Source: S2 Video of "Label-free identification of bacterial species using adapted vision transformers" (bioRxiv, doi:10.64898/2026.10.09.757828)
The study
The authors film clinical bacterial isolates growing in narrow microfluidic traps, by phase contrast without stains, and train neural networks to name the species from the time-lapses. They also test images with less spatial detail.

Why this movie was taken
It is an overview of 60 traps, side by side, each labelled with species and isolate (EL number). Left, Blood dataset: E. coli (EL4876, EL4989, EL4987) and K. pneumoniae (EL4990, EL4991), recovered from spiked donor blood, grown in the device for 60 min before imaging, one image per minute. Right, Clear medium dataset: E. coli, K. pneumoniae, E. faecalis, S. aureus and E. cloacae, precultured in Mueller–Hinton medium, imaged at 30 °C every 2 min. Medium flows through the traps. Grey levels are phase contrast; there are no fluorescent markers. Images were taken at NA 1.45, then filtered to mimic NA 0.70. Each dataset has its own printed clock: Clear medium 0 to 118 min; Blood to 54 min, then held. No scale bar.

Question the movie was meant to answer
How do the cells of each isolate look, and how do they grow in the traps over time, when fine detail is reduced to a simulated NA of 0.70?

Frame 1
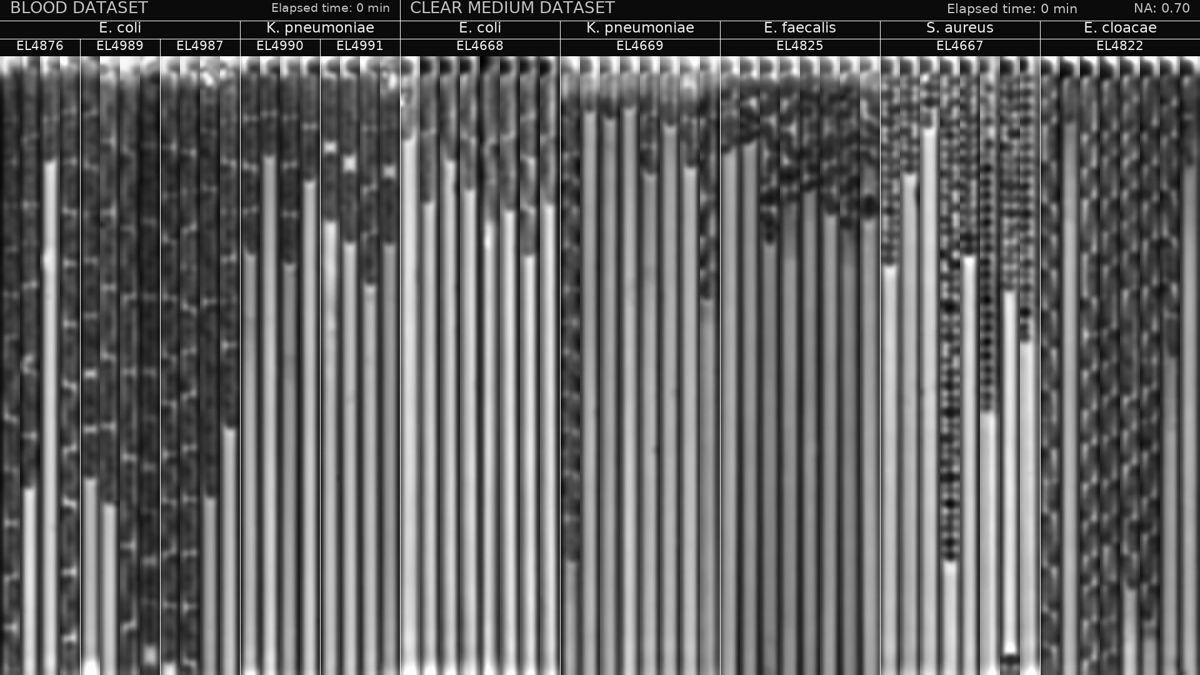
Each trap holds a small bacterial population one or a few cells wide, fed by flowing medium and growing by elongation and division. Dense cytoplasm makes the cells dark in phase contrast against bright empty channel. The columns are packed against one end, where traps of this type have a physical stop that holds cells back while fluid passes (PMC12416834). New cell mass should therefore push the column's free front toward the other end and eventually spill cells out.

Shape comes from how each species builds its wall. In other work, the enterobacteria (E. coli, Klebsiella, Enterobacter) insert wall along their sides and remain rods, whereas S. aureus divides at successive septa in different planes and stays round. Here the staphylococci form beaded columns and E. faecalis a mottled pack. E. coli and K. pneumoniae make smoother dark columns broken by brighter junctions, probably cell ends. E. cloacae looks different, an oblique staggered pattern, because its slimmer rods probably fit two abreast. E. coli and K. pneumoniae should be hardest to separate at simulated NA 0.70.

The populations start unequal. Blood-derived E. coli and E. cloacae already fill many traps, while both K. pneumoniae sets, clear-medium E. coli and E. faecalis mostly occupy short stretches. The blood isolates have had 60 min in the device, but loading also sets column length, so this frame cannot rank growth rates. Front advance will be the test.

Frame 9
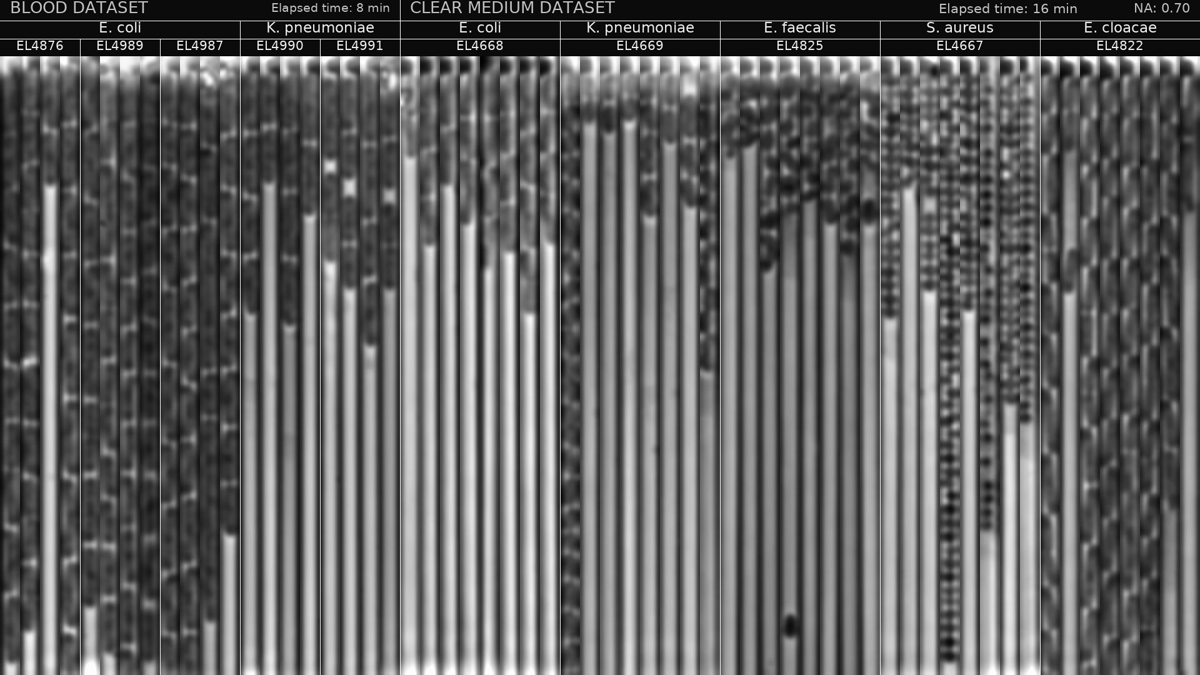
The bacteria are turning medium into new cell length along the whole of each column. In blood-derived E. coli EL4876, a long column's front advances several times farther than a short one's, yet both lengthen by about 30%, as expected if every cell elongates and pushes those beyond it. The bright junctions slide outward with the column.

Blood-derived K. pneumoniae also gains about 30% in 8 min, implying doubling in roughly 20 min. Clear-medium E. coli needs its full 16 min for a similar gain. Culture conditions differ, so this is not purely a strain effect. Among clear-medium isolates, E. cloacae gains most, around half, and E. faecalis least.

The front-advance test needs a correction: some columns also gain cells by arrival. One S. aureus column roughly quadruples, too fast for division, and E. cloacae appear beyond a gap in one trap. A dark body, probably a cell or small cluster, has entered an E. faecalis trap at its open end, probably carried toward the barrier by flow.

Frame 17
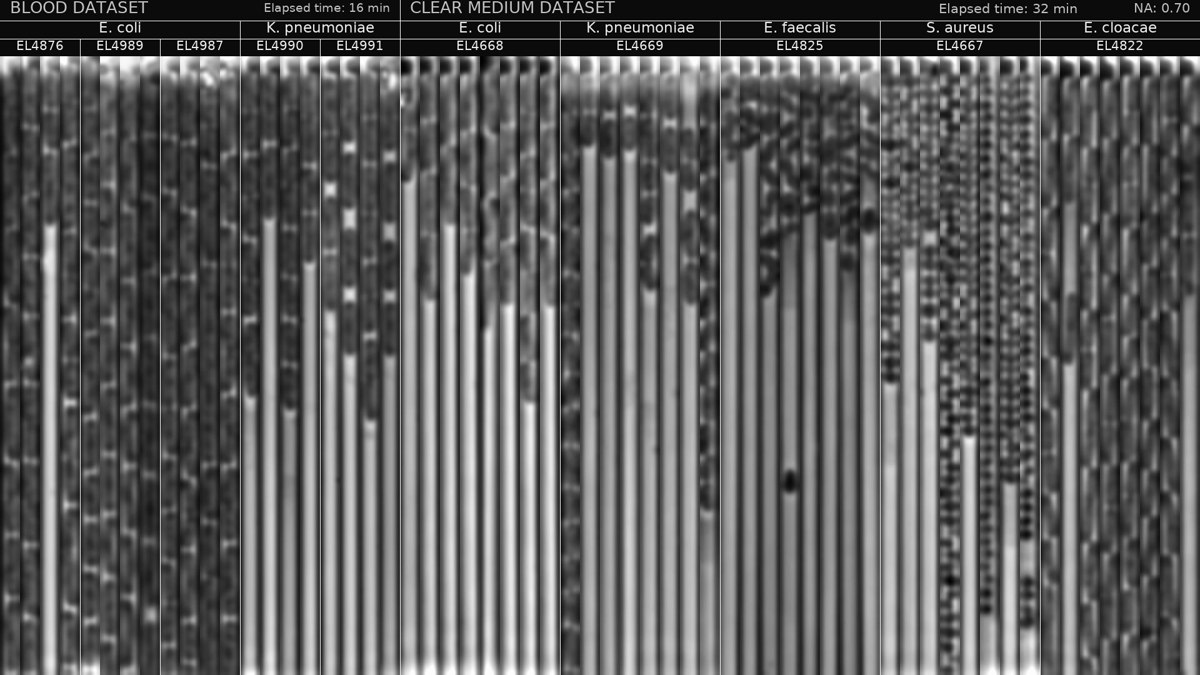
The blood-derived bacteria are still growing exponentially. K. pneumoniae columns of very different lengths again gain about a third in 8 min, as does the short E. coli EL4876 column, so doubling stays near 20 min. Inside EL4991, existing bright junctions slide outward and new ones open, probably as daughter cells finish separating. The other blood E. coli columns now reach the open end, so further growth should expel cells.

In clear medium, over 16 min, E. coli again gains about a third, K. pneumoniae closer to half and E. cloacae around 60%. E. faecalis gains only about a tenth, possibly reflecting slow growth at 30 °C or a lag.

S. aureus advances unevenly. Some columns jump, then slow, and one now has a cluster beyond a gap, so arriving cells still add to division. The body in the E. faecalis trap moves steadily inward, supporting transport by flow. The E. cloacae that settled beyond a gap now move outward ahead of their column, and the gap stays almost the same length. They came to rest at the edge of a slightly darker stretch of fluid that the column was already carrying in front of it. The growing column therefore probably pushes them through this trapped fluid or secreted material.

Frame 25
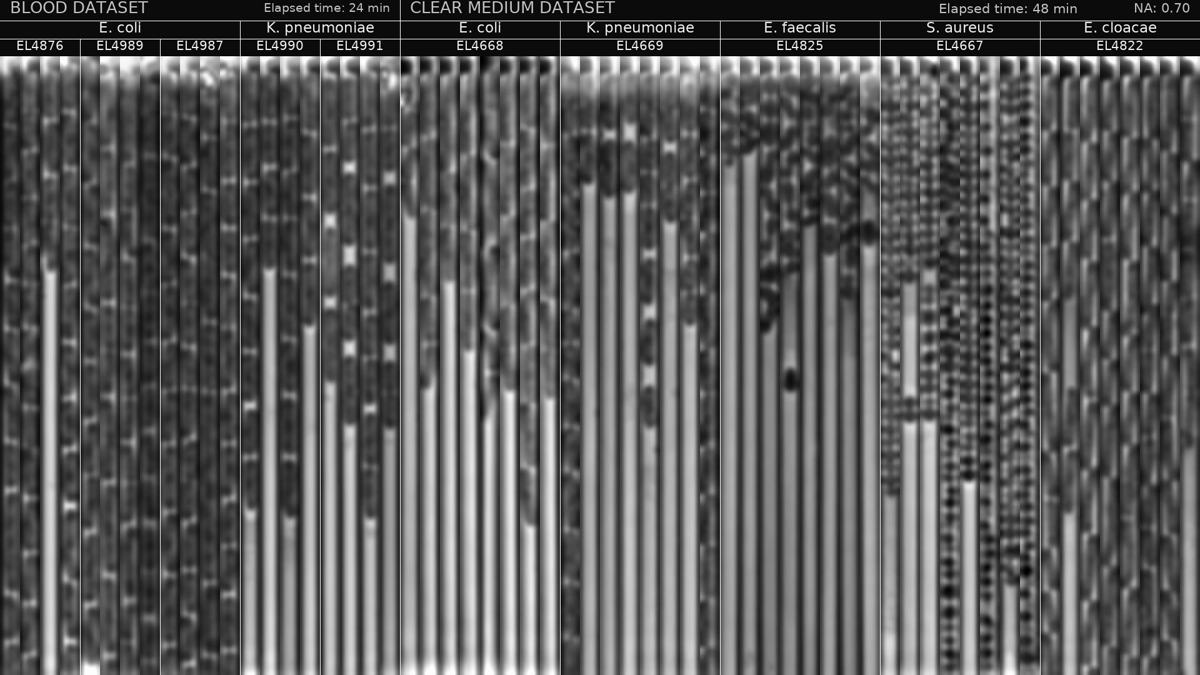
The bacteria keep growing along the whole column, and blood-derived K. pneumoniae EL4991 now shows it directly. In one trap, three bright junctions and the front each moved more than a quarter farther from the barrier in 8 min, so cells deep in the column grow about as fast as those at the front, with no sign of nutrient shortage. EL4990 gains about 35%, still doubling in roughly 20 min, and EL4991 a little under 30%.

In clear medium, over 16 min, E. cloacae again leads: its front and its internal cell ends move about 70% farther from the barrier, a doubling near 21 min. K. pneumoniae gains just over half, except in one trap where the cells slipped back, closing a gap near the barrier, before growing outward again. E. coli gains about 40%, and E. faecalis mostly 15% or less.

One S. aureus trap abruptly gains a cluster beyond a wide gap, probably arriving cells. The separated E. cloacae travel outward with their column across an unchanged gap, supporting pushing through trapped material. The body in the E. faecalis trap slows and stops short of the pack, close to the edge of a slightly darker plug of fluid that the pack also pushes ahead of it. That plug probably holds the body off, though weaker flow or wall friction could contribute.

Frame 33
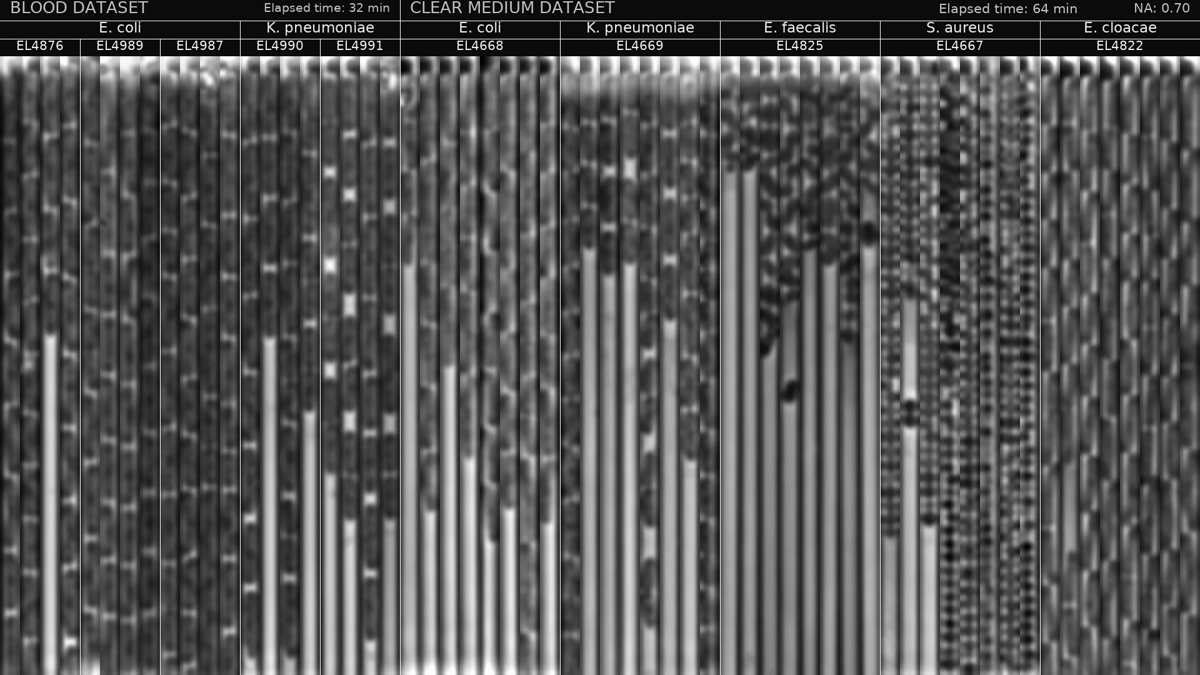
The bacteria keep growing exponentially, and clear-medium K. pneumoniae now clearly outpaces E. coli. Its fronts gain roughly 60–65% in 16 min, and the internal gaps of one column move outward in similar proportion, so cells near the barrier grow as fast as those at the front. Clear-medium E. coli gains about 40%, implying doubling in about 33 min. Blood-derived EL4990 and the short E. coli EL4876 column still gain about a third in 8 min, and EL4991 slightly less. Between EL4991's wide gaps, finer junctions become clearer, probably newly separating daughters.

E. cloacae has filled its remaining open traps and must now lose cells at the exit, because the cell ends inside full traps still move outward by about 70%.

Two more S. aureus columns reach the end. One advances steadily, as division could explain, and the other finishes with a jump too quick for division, probably arrival or repacking. In a trap already full of S. aureus, the barrier half has darkened and lost its beads. Dividing cocci may be packing into overlapping layers there because they cannot slide out.

E. faecalis remains slowest and uneven, gaining between almost nothing and about a fifth. The body in its trap makes a last small inward step, turns oblique and elongated, perhaps a pair of cocci, and then moves outward at the pack's pace. It rides on the darker plug ahead of the pack, which supports pushing.

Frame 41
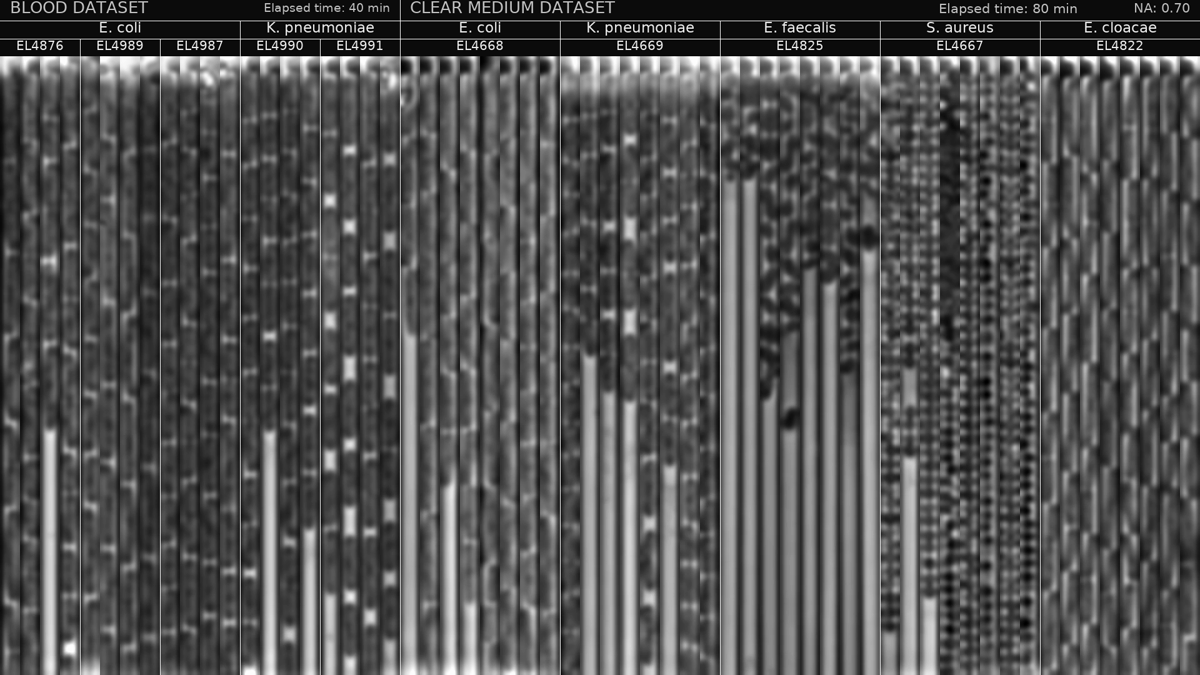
The bacteria keep growing exponentially, and blood-derived K. pneumoniae EL4991 now shows cell separation within that growth. In one trap new bright gaps open about midway between the older ones, supporting the idea that the finer junctions were daughters finishing separation. Older gaps and fronts in EL4991 all move outward by nearly 30%, while EL4990 and the short E. coli EL4876 column gain about 35%, so crowding has not visibly slowed them.

In clear medium, over 16 min, E. coli gains about 40% and K. pneumoniae about 65%, a doubling near 22 min. One K. pneumoniae front advances further, partly because new gaps add length without cell mass. In the full E. cloacae traps, cell ends still slide outward by more than 70%, so this isolate keeps the fastest growth in clear medium. Its remaining gap slides to the open end and leaves, still about as long as at the start.

E. faecalis mostly gains only 10–15%. Its detached body moves outward almost in step with the pack, with the distance between them nearly fixed, as expected if the pack pushes it through the trapped plug. Two S. aureus columns gain a modest 15–20%, compatible with division alone; in a third, the column closes much of the gap to its separated cluster, which enlarges by division, arrival or repacking.

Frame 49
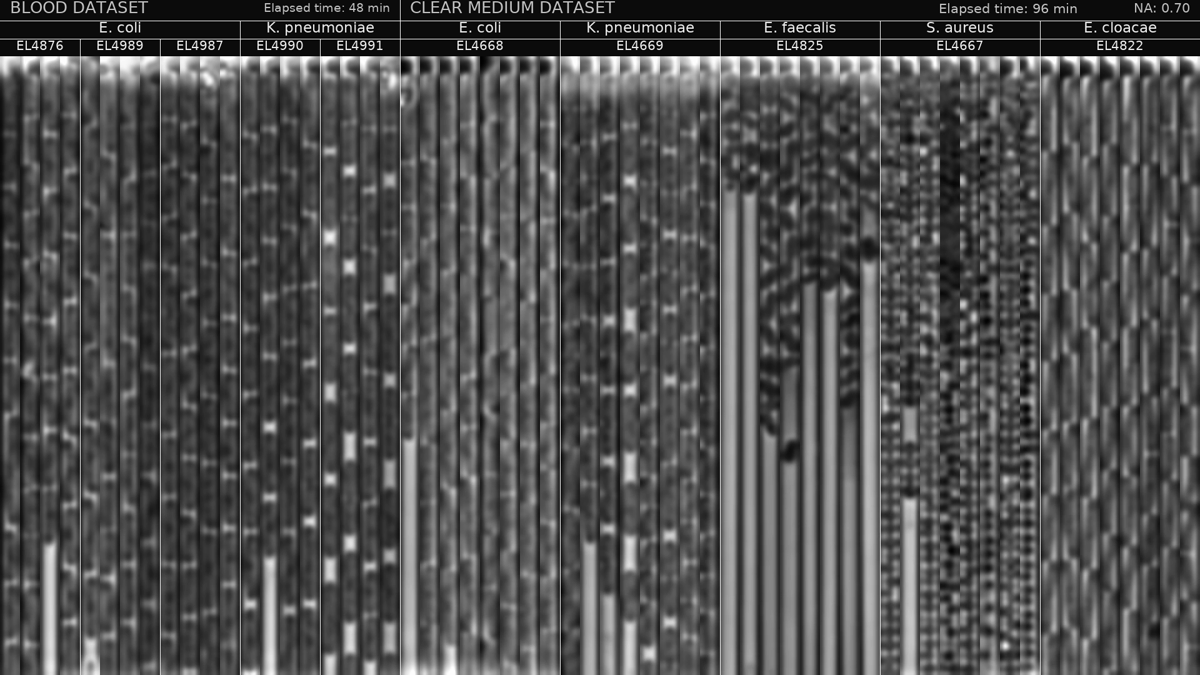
The rod populations are still growing exponentially, with no visible slowing as traps fill. Blood-derived EL4990 and the short E. coli EL4876 column again gain about a third in 8 min. EL4991's internal gaps move outward by 25–30%. Another EL4990 column and the last open EL4991 columns reach the open end, so further growth there should expel cells.

In clear medium, over 16 min, both measurable E. coli fronts gain about 40%, and cell ends inside full E. cloacae traps move about 70% farther out. K. pneumoniae fronts gain about 65%, but gaps inside one column gain only about 60%. In that column a gap opens abruptly behind the end cell, probably as it separates and shifts outward, so the front slightly overstates growth; doubling is still near 22–24 min.

E. faecalis gains mostly 5–12%, with its detached body moving outward almost in step with its pack, supporting pushing through trapped fluid. One S. aureus column gains about 11%, compatible with division; another fills its last stretch within about 2 min, too fast for division, so arrivals or repacking are likelier. Near the barrier, several S. aureus columns now grow darker and less clearly beaded, while cells there move out by only a few percent. New cocci probably pack more densely there instead of pushing the column along.

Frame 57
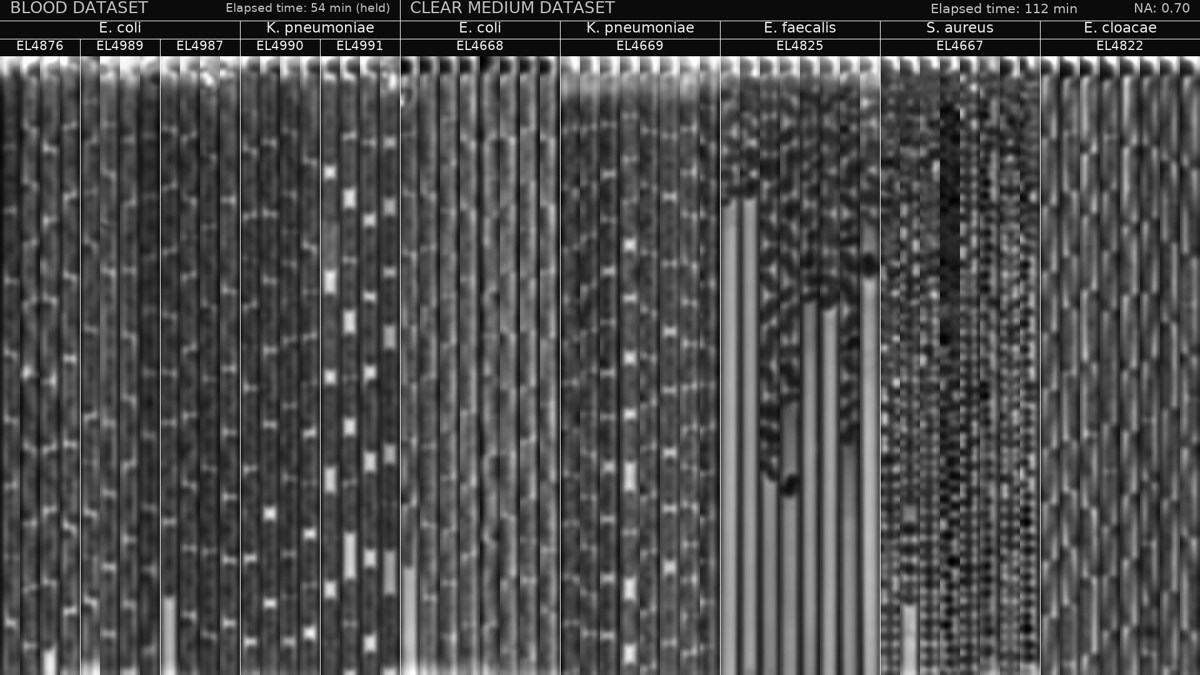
The full rod columns now turn growth into cell loss. One blood-derived E. coli EL4987 column stays full until 53 min, then suddenly leaves about a cell length empty at its open end, the clearest sign of the expected expulsion. The EL4876 front gains about 22% in 6 min, and EL4990's internal gaps slightly more, so doubling remains near 20 min.

K. pneumoniae EL4991's gaps move out about 17% in 5 min, then jump another 6–12% in the last minute in all four traps. In the measurable traps the cells lengthen by only about 4–5% in that minute, while gaps between them widen sharply, nearly doubling in one trap. Most of the jump is therefore cells moving apart, not growth. EL4990 and nearly all E. coli traps keep their usual pace, so a brief pressure change acting on EL4991's loosely spaced cells is a plausible cause.

In clear medium over 16 min, K. pneumoniae's gaps again move out about 60% as its last fronts exit, E. coli's front gains about 35%, and E. cloacae keeps sliding out by about 70%. E. faecalis gains 7–13%, its detached body still keeping pace with the pack. One S. aureus column stalls, then advances by over a fifth within 4 min and nearly closes its gap, perhaps jammed cocci slipping and repacking rather than dividing.

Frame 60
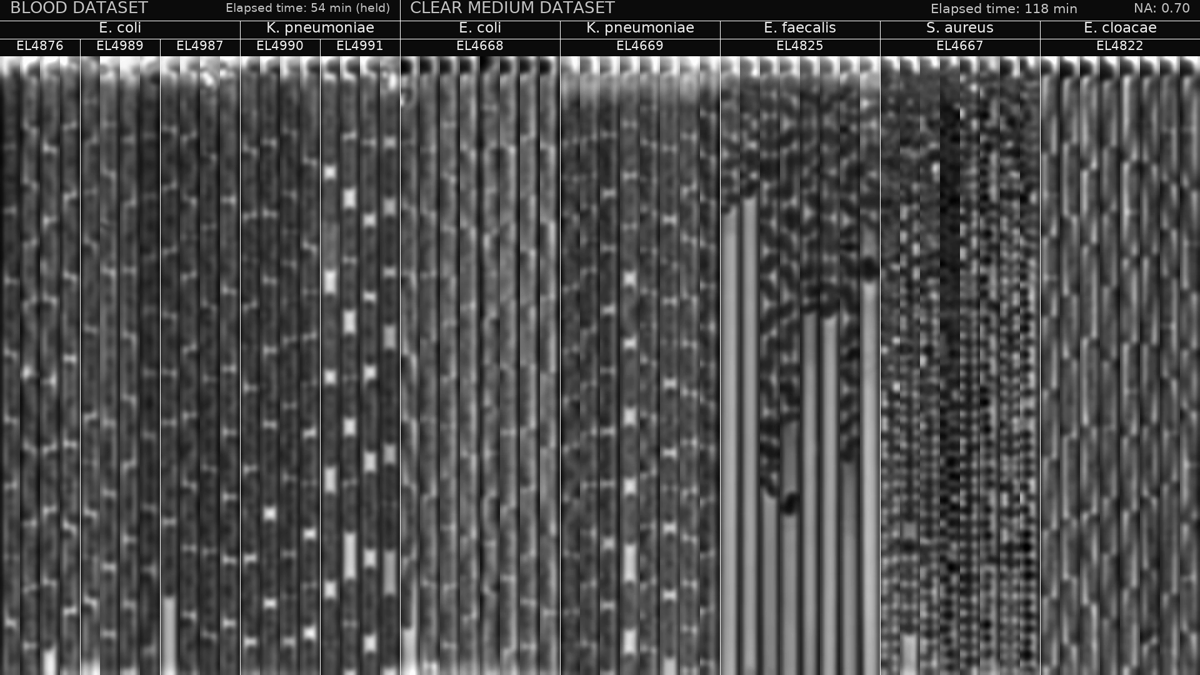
Growth in clear medium holds its pace to the last frame; the blood panels are held, so they add nothing. K. pneumoniae gaps at several depths all move about 20% farther from the barrier in 6 min. That keeps doubling near 22 min and shows that cells throughout the full traps are still elongating while their excess leaves. In one trap a new bright gap opens within 2 min about midway between two older ones, probably daughter cells parting. Cell ends in the full E. cloacae traps move slightly farther, about 23%, a doubling near 20 min. E. coli's last visible front and internal cell ends gain about 12–13%, a doubling near 34 min.

E. faecalis fronts mostly gain only 3–6%, with one stalled, so doubling probably takes well over an hour. The detached body again matches its pack's advance. One S. aureus front gains about 6%, half of it in the first 2 min, as slipping cocci would do. Most other S. aureus cells move out by only about 2%, and their packs stay dark and crowded toward the barrier.

At simulated NA 0.70, cocci and rods remain distinct. E. cloacae keeps its lengthwise streaks, and growth rate and cell-gap pattern still help separate K. pneumoniae from E. coli.

